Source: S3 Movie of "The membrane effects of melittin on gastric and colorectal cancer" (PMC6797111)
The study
The authors add melittin, a cell-lysing peptide from bee venom, to three human cancer cell lines (AGS, gastric; COLO205 and HCT-15, colorectal) and examine the cells at short times by light, fluorescence, atomic force and electron microscopy.

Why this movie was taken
It is the HCT-15 member of a set of three light microscopy movies, one per cell line. According to the paper, HCT-15 normally grows as adherent clumps. Cells were seeded overnight on poly-D-lysine coated glass coverslips and imaged in PBS on a Nikon Eclipse TS100. There is no stain or fluorescent marker; the picture is transmitted light only, in a single panel. The matching figure uses 20 µg/mL melittin and covers a 15-minute time course; the methods mention 10 or 20 µg/mL, and the movie caption does not give the dose. There is no printed clock or scale bar in the frames seen. The frame interval, the moment of addition and whether any frames precede it are not stated.

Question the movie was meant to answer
Does the appearance of HCT-15 cells change after melittin is added, and if so how, when and in which cells?

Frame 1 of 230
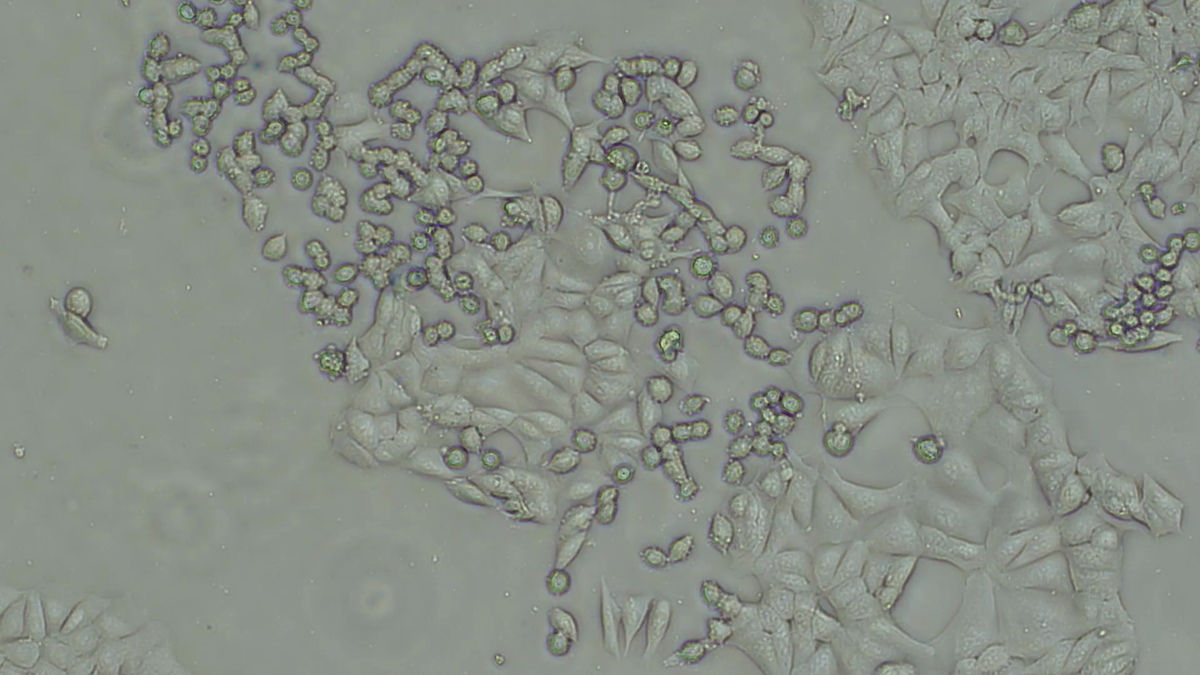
HCT-15 cells are colorectal carcinoma cells that retain epithelial habits: they grip the coated glass, adhere to their neighbours and grow as clumps. Here they occupy two states. Broad islands of flattened, polygonal cells meet along narrow, continuous borders, some with faint nuclei. Around and between these islands, many rounded cells sit in chains and clusters, their thickness giving them dark rims in this unstained image. These are probably weakly spread cells, perhaps with some in mitosis or dying; shape alone cannot separate these.

Each cell depends on its plasma membrane to hold ion gradients, and so its volume, while the cortical actin beneath supports its shape. Melittin is a short, cationic, amphipathic peptide known from other work to insert into lipid bilayers and permeabilise them. Ion and water entry could then swell the cell, lift blebs off the cortex and let cytoplasm leak out, so the experiment asks whether spread and rounded cells fail alike.

At this point the spread cells look largely intact, with crisp borders, tapered attached edges and no large clear blebs. A few rounded cells are already knobbly or coarsely granular, including one irregular, dense body that is probably dead. Since the time of addition is unknown, this is a reference state, not a proven untreated one.

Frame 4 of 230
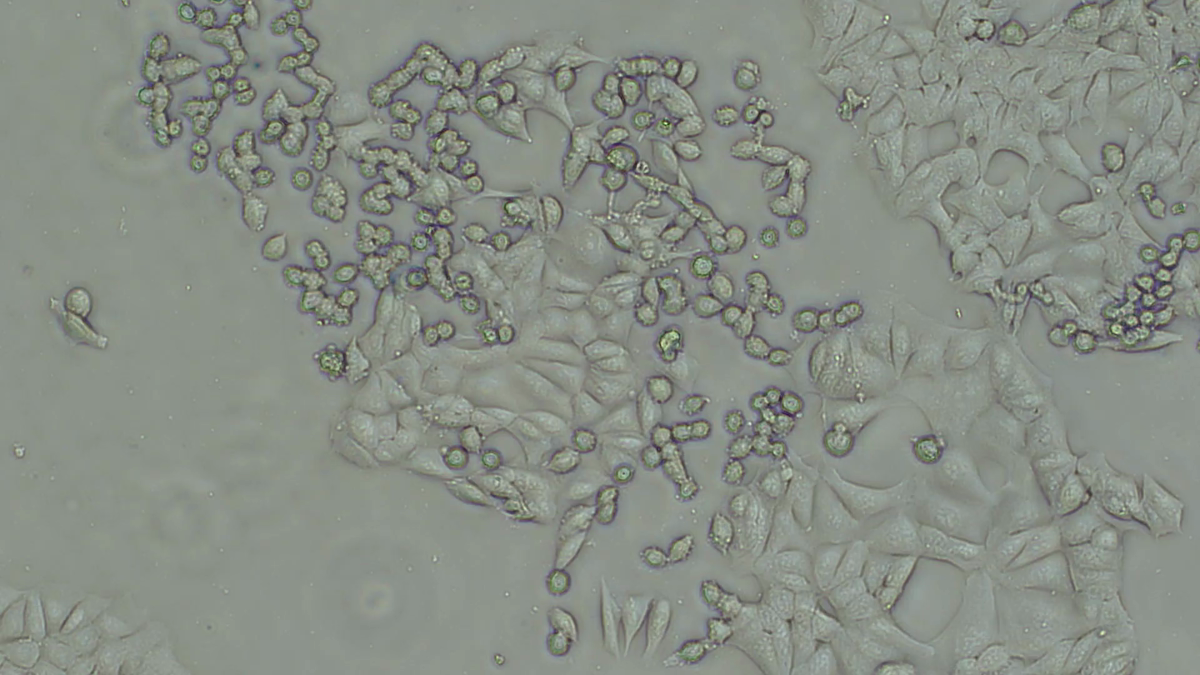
The HCT-15 cells show no change of state over these four frames. Spread cells keep their continuous shared borders and attached edges, rounded cells keep their diameters and dark rims, and no cell visibly puts out a new bleb, swells or detaches.

The knobbly cells noted earlier also stay as they were. The dense body at the island's edge carries the same ring of small round protrusions throughout, so its blebbing was already present when the recording began. That fits a cell that was dying or dead beforehand, although very early melittin damage cannot be excluded, and these cells should not be counted later as new responders.

This is weak evidence for stable cells, because the first three frames are almost the same image and may cover very little real time. Either melittin has not reached the cells, or it is binding and leaking ions below what transmitted light can show, or too little time has passed for cells to alter volume or shape.

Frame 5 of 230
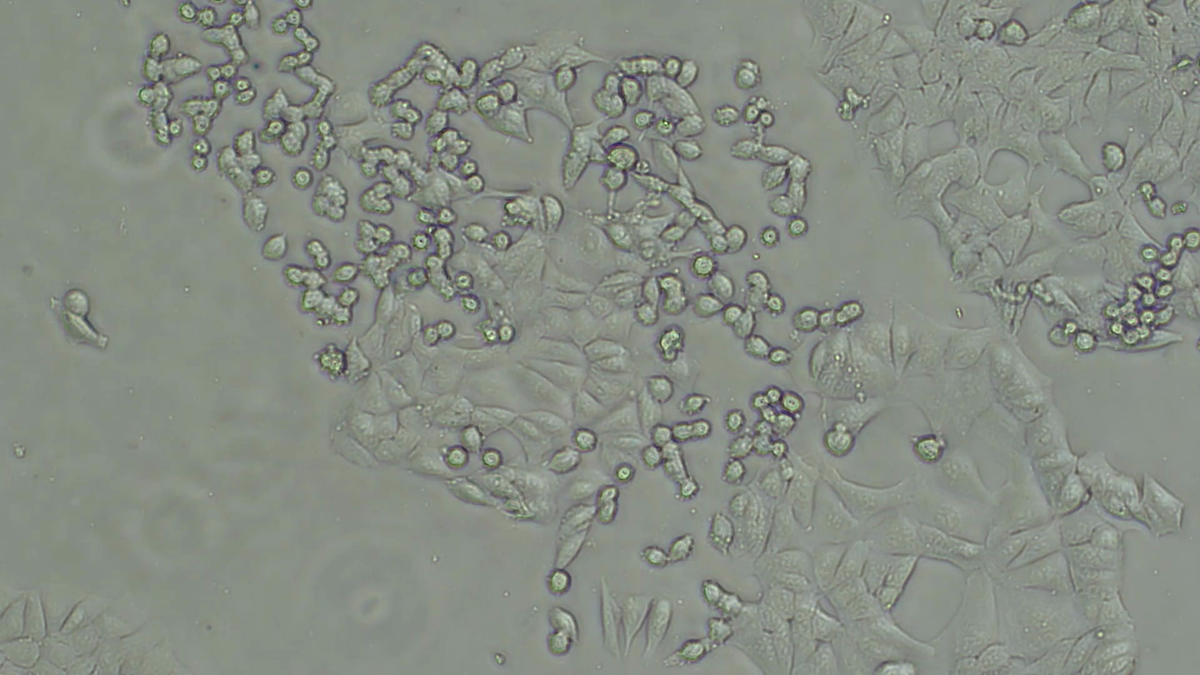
The HCT-15 cells show no convincing response over this single step. The spread cells keep the same outlines, shared borders and thin anchoring processes, and the rounded cells hold their diameters and places in their chains. No cell gains a bleb, swells or lets go of the glass, so adhesion and volume control appear to be holding.

The island cells do look fainter and the rounded cells brighter at their centres, which could be mistaken for leaking cytoplasm or swelling. The shift happens at once across the field, including in the probably dead, knobbly body, while cell outlines stay put, so a small change of focus or lighting explains it better than membrane damage.

Handling the dish, perhaps to add melittin, could cause such a shift, but that is a guess. Later loss of contrast in the islands should be judged against this new appearance, with blebs or changed outlines as firmer evidence of injury.

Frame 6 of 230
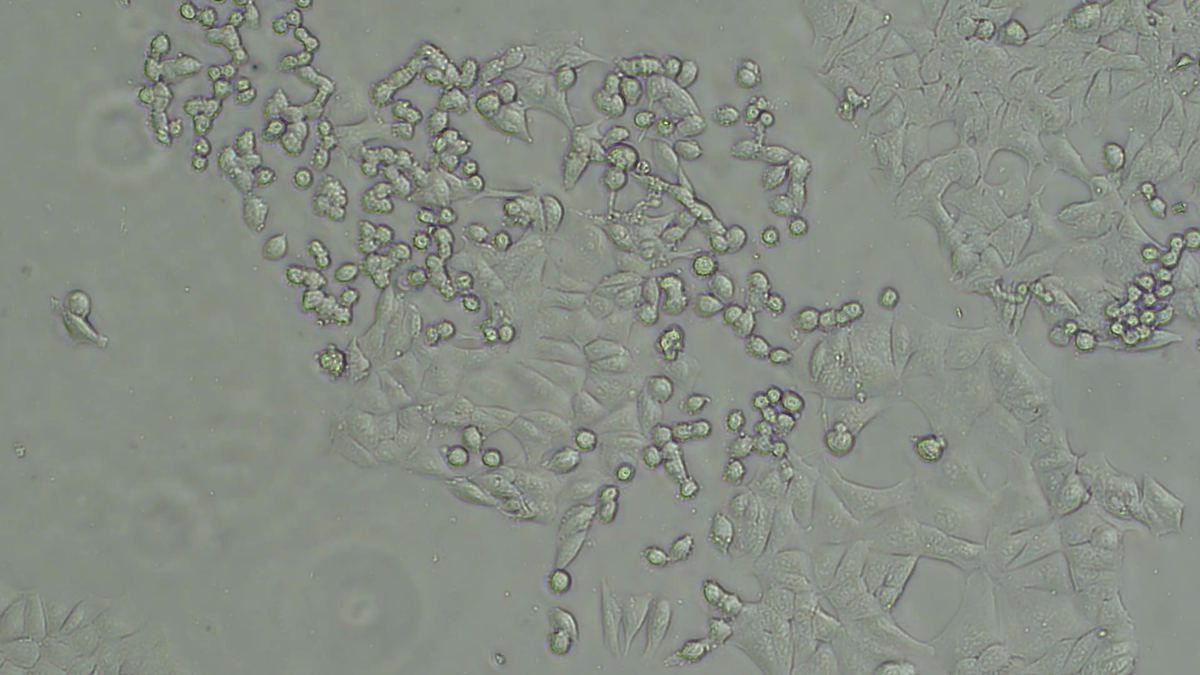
A loose, rounded cell has arrived at the edge of a spread island, just beyond a short chain of rounded cells, where there was open glass one frame ago. A cell cannot crawl there or round up from nothing in one step while its neighbours hold still, so it was most likely carried in by fluid or settled from above. A beaded strand of material beside the spread cells in the central cluster also looks more distinct, and may have been moved by the same flow.

This adds some support to the guess that the dish was being handled, perhaps for melittin addition, although evaporation or convection currents could also carry a loose cell.

The attached cells resist whatever flow there was. The chains, the island borders and the knobbly bodies keep their outlines and positions, and no new blebs or swelling are visible. The newcomer therefore reports transport, not a membrane response, and should not be counted as a responding cell.

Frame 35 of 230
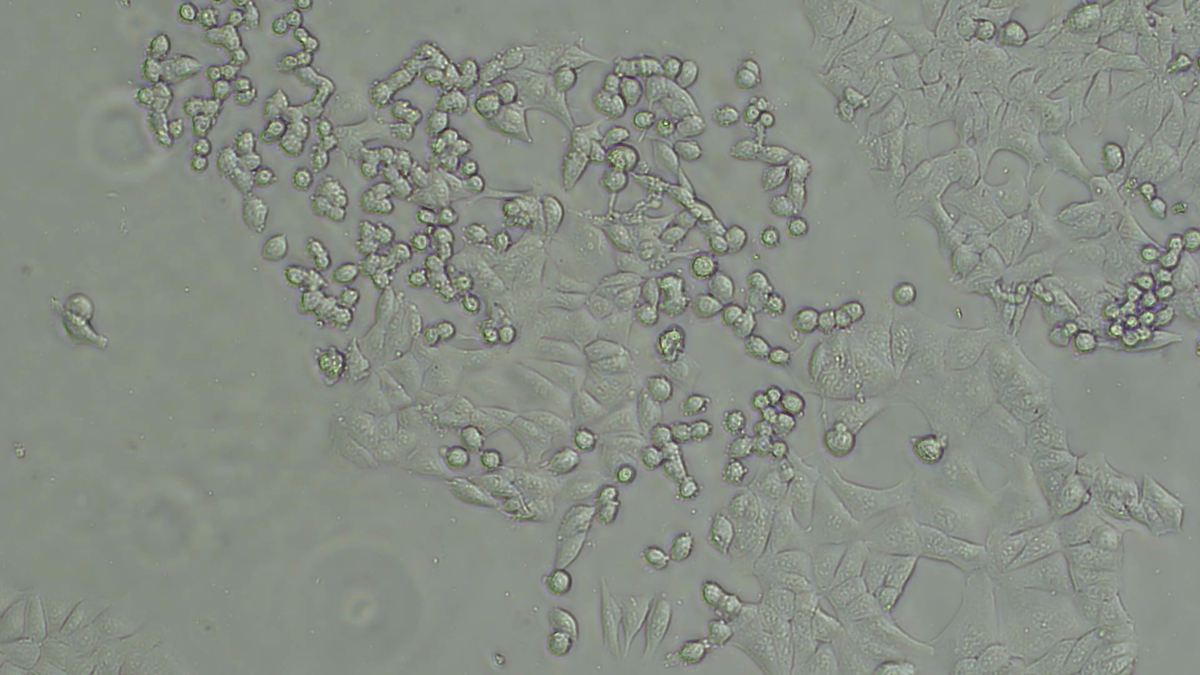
Loose and weakly attached HCT-15 cells begin to change before the spread islands do. The newcomer drifts about three quarters of a cell diameter past its chain, slowing only gradually, and over the last third of the interval it grows by about 8% in diameter while its thick dark rim thins. A rounded cell that takes in water would enlarge and become optically thinner in this way, so it is a plausible early case of membrane leakage. Settling flatter on the glass could add to this, and the neighbouring chain cells do not follow.

A dense, refractile body at the free edge of the upper island also changes, from compact and bright to a paler oval with a visible rim, mostly between frames 26 and 35. It was already abnormal, so further breakdown is as likely as a response by a healthy cell. The knobbly body beside the central island starts to push a small lobe from its lower side.

Elsewhere small knobs stand out more clearly on several rounded cells, so there is no general smoothing. The spread cells keep their shared borders and anchored edges. The central island is steady, while granules and nuclei become slightly plainer in parts of the neighbouring island, too little yet to call permeabilisation.

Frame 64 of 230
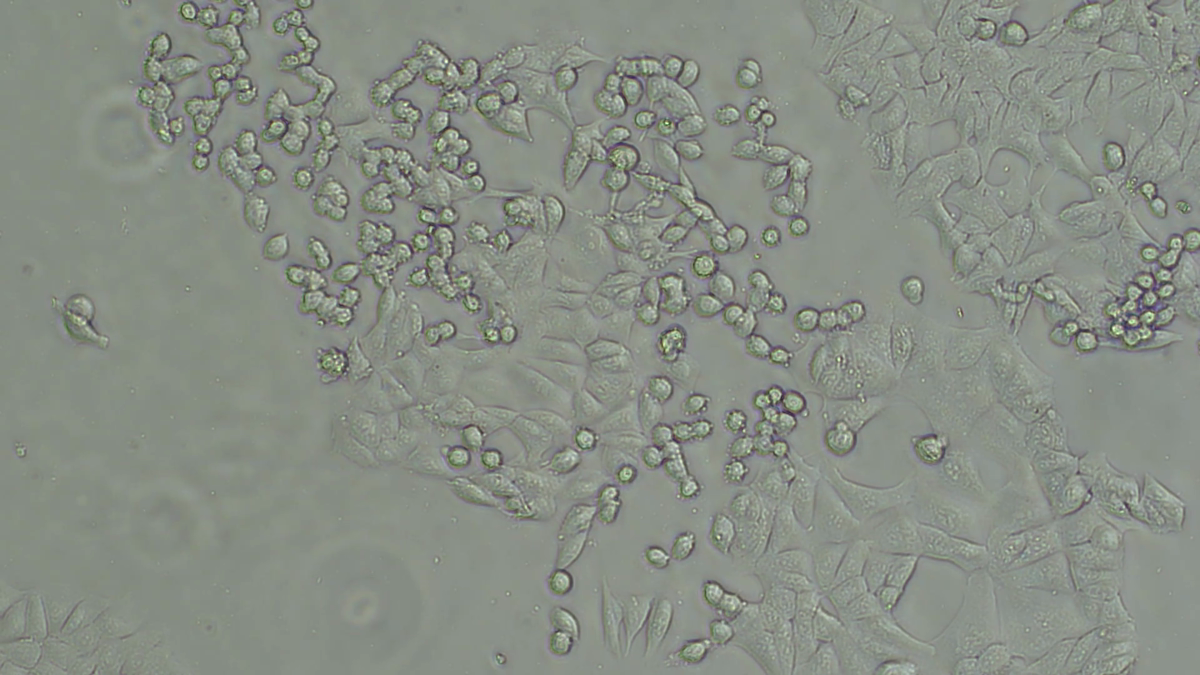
The loose newcomer gives the clearest sign so far of failing volume control. It swells further, to about 15% above its arriving diameter, its interior becomes pale with visible structures, and from about frame 44 a smooth rounded lobe pushes out of one side. Membrane lifting from the cortex while water enters would make such a bleb. Turning could reveal a lobe, but would not by itself enlarge the cell. Its drift continues, more slowly.

Spread cells begin to change too. In the neighbouring island, granules and nuclei stand out more clearly in several flat cells, strongly in the one beside the knobbly, probably dying cell, and a small pale bead appears on an edge cell that is turning granular. Diluted or thinned cytoplasm would unmask organelles like this. Focus is a weaker explanation, because the cells of the central island change much less over the same frames.

The knobbly body beside the central island lengthens the lobe on its lower side, so membrane is still being lifted from a cell that was abnormal at the start.

The rounded chains hold their places, and the islands keep their borders and grip. The response is therefore scattered, with no widespread lysis.

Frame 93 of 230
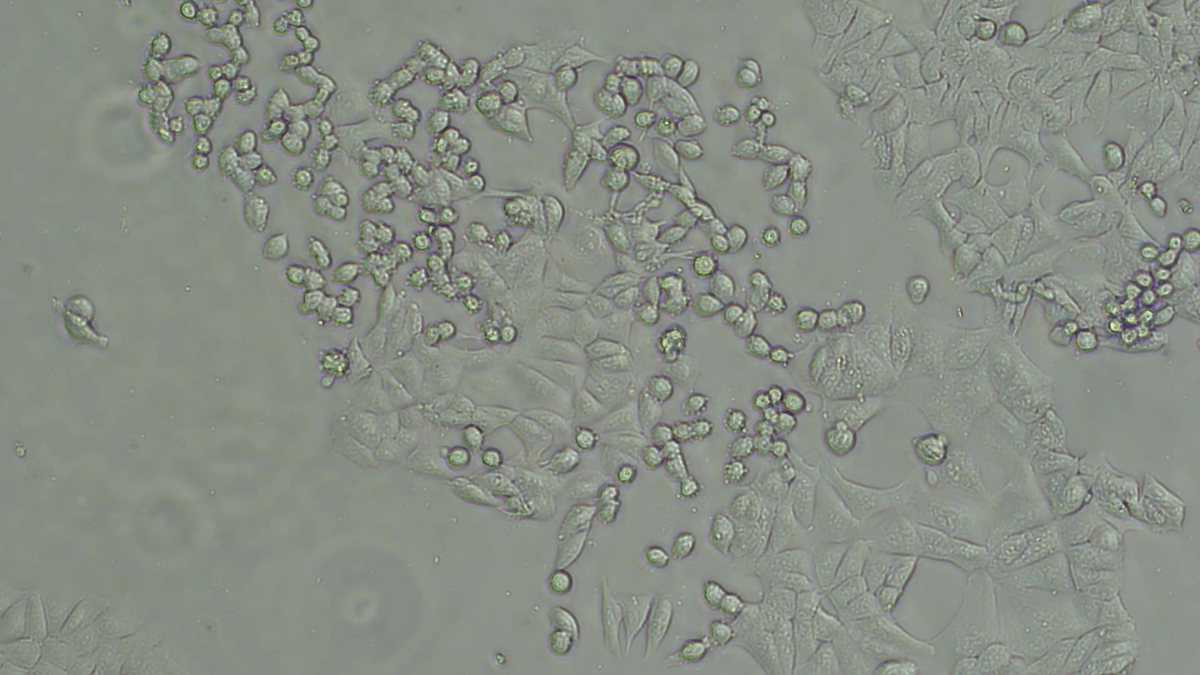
Spread HCT-15 cells now lose shape. The flat cell beneath the tight rounded cluster pulls in its long tapered tip over about ten frames, from about 68 to 80, and becomes blunt and coarsely granular while the rounded cells above it stay put. Such a fast collapse suggests that the cell loses adhesion and cytoskeletal support at its tip and that its cytoplasm changes, as expected after membrane injury; detachment alone is possible.

The spread cells beneath the beaded strand also start to draw in their free edge, slowly from about frame 75 and faster by frame 93, baring a little glass. Contraction of living cells would do this as well as failing adhesions.

Below the dying cell in the gap between spread cells, a pale patch appears near frame 76, angular at first, and rounds into a small smooth oval by frame 93. This looks like a fluid-filled bleb. It could come from the dying cell or from the thin spread cell it sits over. The dying cell itself becomes rounder.

The knobbly body at the island's edge lengthens its lobe. Nuclei and granules keep sharpening in the neighbouring island, while the newcomer has stopped swelling. The rounded chains hold their places.

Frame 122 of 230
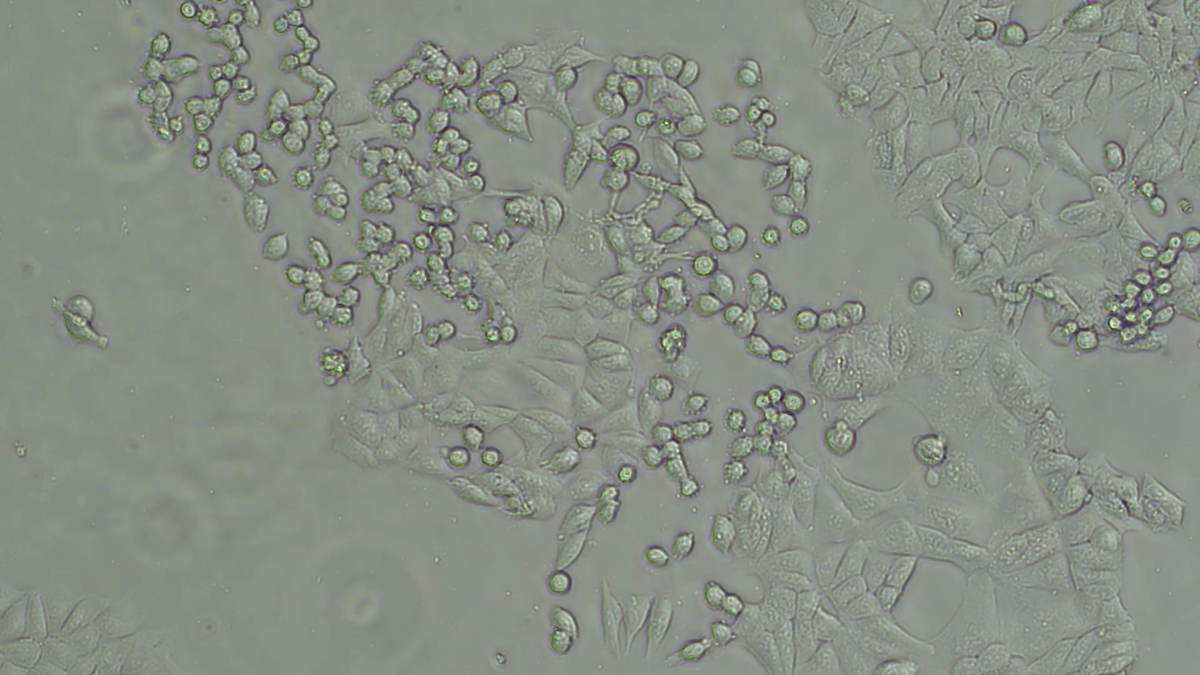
The spread cells beneath the beaded strand continue the largest shape change so far. Their free edge retreats steadily, leaving bare glass and branching fibres behind, and the cell bodies bunch up. The total draw-in since it began is a little over half a rounded-cell diameter. Cortical contraction on failing adhesions would do this, so the cells are pulling together rather than bursting.

The flat cell next to them shows its nucleus and surrounding granules much more clearly. Loss or dilution of cytoplasm could unmask them, and stretching by the contracting neighbours could thin the cell too. Focus is a weaker explanation, because contrast in the neighbouring central-island cells hardly rises.

The pale bleb below the dying cell grows into a fuller oval, more slowly than before. Its attachment to the dying cell or to the spread cell beneath is still unresolved.

Two compact cells also lose their dark appearance: one at the lower end of the tight rounded group below the short chain becomes a pale ring, and the barred column at the top of the central cluster fades. Content loss or swelling is likely, but flattening is possible. Most rounded cells keep their rims and places. The newcomer stays enlarged and starts to take its side lobe back into an oval outline.

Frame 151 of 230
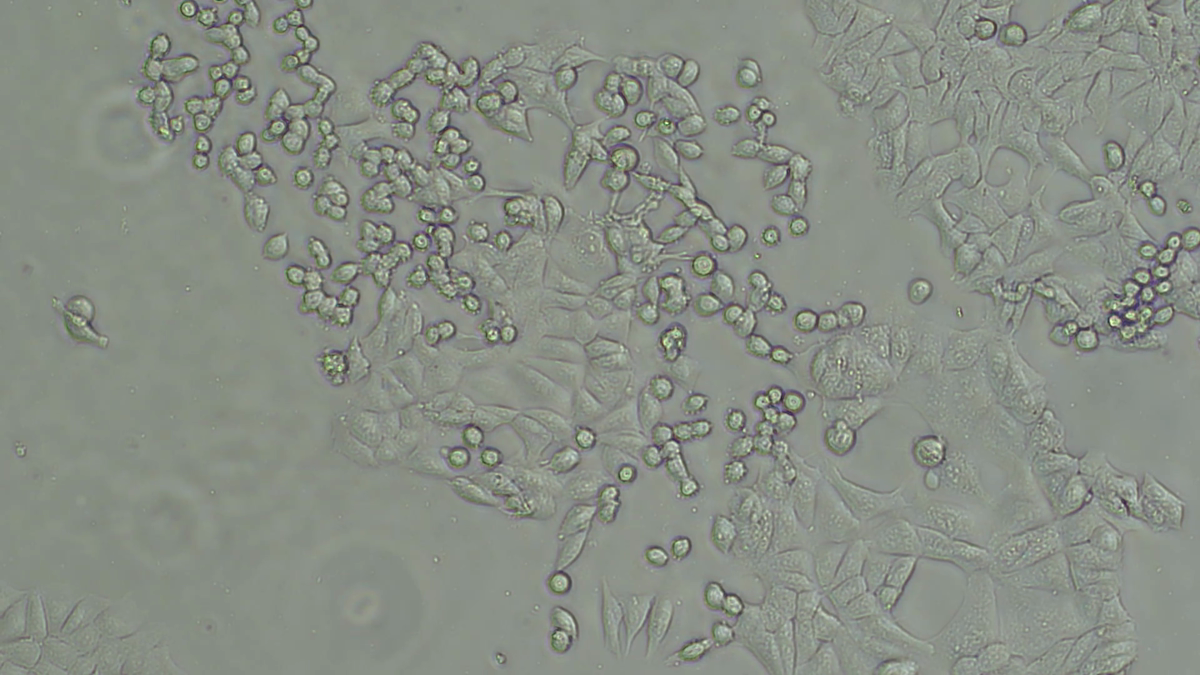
The HCT-15 cells still change one at a time, without mass lysis. The spread cells beneath the beaded strand go on drawing in, but at about half the earlier pace, as though contraction were reaching what the remaining adhesions allow. The flat cell next to them keeps its conspicuous nucleus, now a clear oval holding small bodies that are probably nucleoli. Loss or dilution of cytoplasm through a permeabilised membrane could unmask a nucleus this way, so this cell is a candidate responder, although no bleb marks it.

The pale bleb below the dying cell gains a little more and then nearly stops growing. Probably the water influx that inflated it has slowed, or the membrane has reached its limit. The knobbly body at the island's edge takes back its single large lobe and shows a few smaller ones instead, so its blebbing is still dynamic rather than a fixed shape.

Below the central island, one of a pair of loose rounded cells pulls in its pointed upper end and becomes smaller and rounder, which is retraction, not swelling. The barred column at the top of the central cluster continues to fade. Most rounded chains hold their sizes and places, and the islands stay attached.

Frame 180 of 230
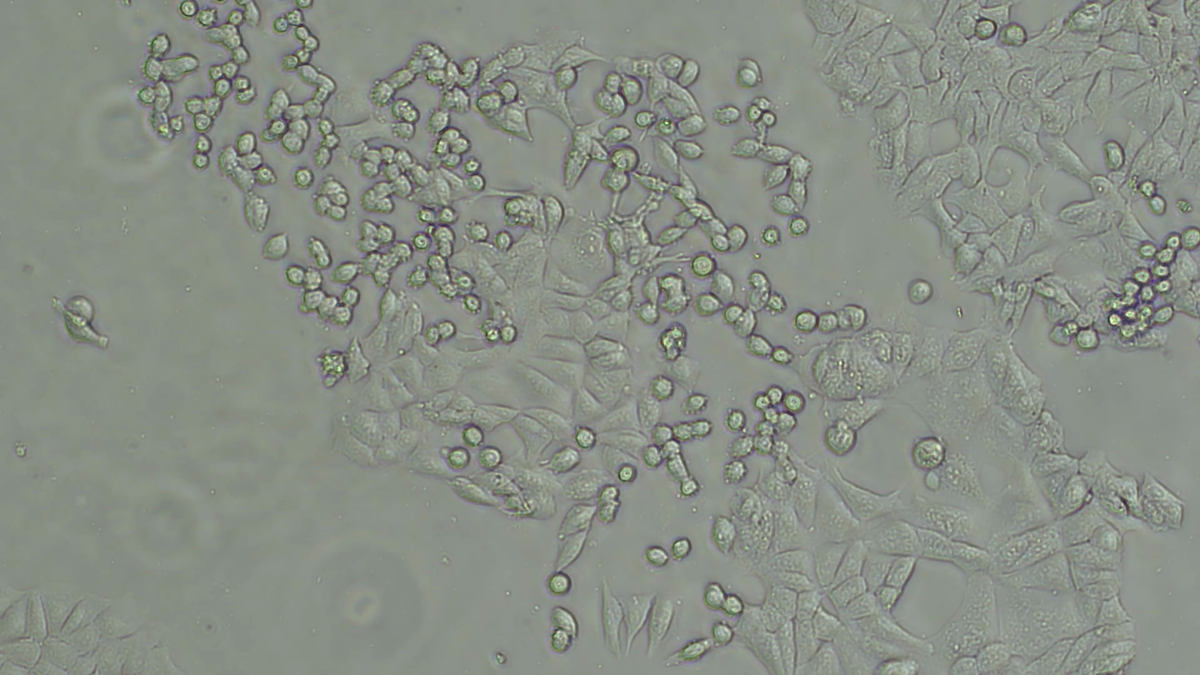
New HCT-15 cells join the response. One of three rounded cells at the lower edge of the central island changes between about frames 160 and 176: its dark rim thins on one side, its outline broadens and its contents become pale and visible. Water entering through a leaky membrane would do this. Its two rounded neighbours keep their dark rims, so susceptibility or exposure differs from cell to cell.

The domed group at the near end of the neighbouring island also starts to move. Two flat cells at its side thicken into rounded, granular bodies, and from about frame 175 its broad thin margin begins to pull in. Cells beneath the beaded strand tighten into narrower strands. Contraction with failing adhesion fits all of these, and it need not involve a burst membrane.

The pale bleb below the dying cell neither grows nor ruptures, so its inflation has stalled. A second pale patch begins to show further along, at the edge of the spread cell beneath. The knobbly body pushes out a lobe again, after withdrawing one.

Most rounded chains keep their sizes. That argues against widespread bursting, but not against permeabilisation: in red cells, melittin can release haemoglobin while cell volume hardly changes [PMC5571175]. A dye-exclusion test would separate leaky cells from intact ones.

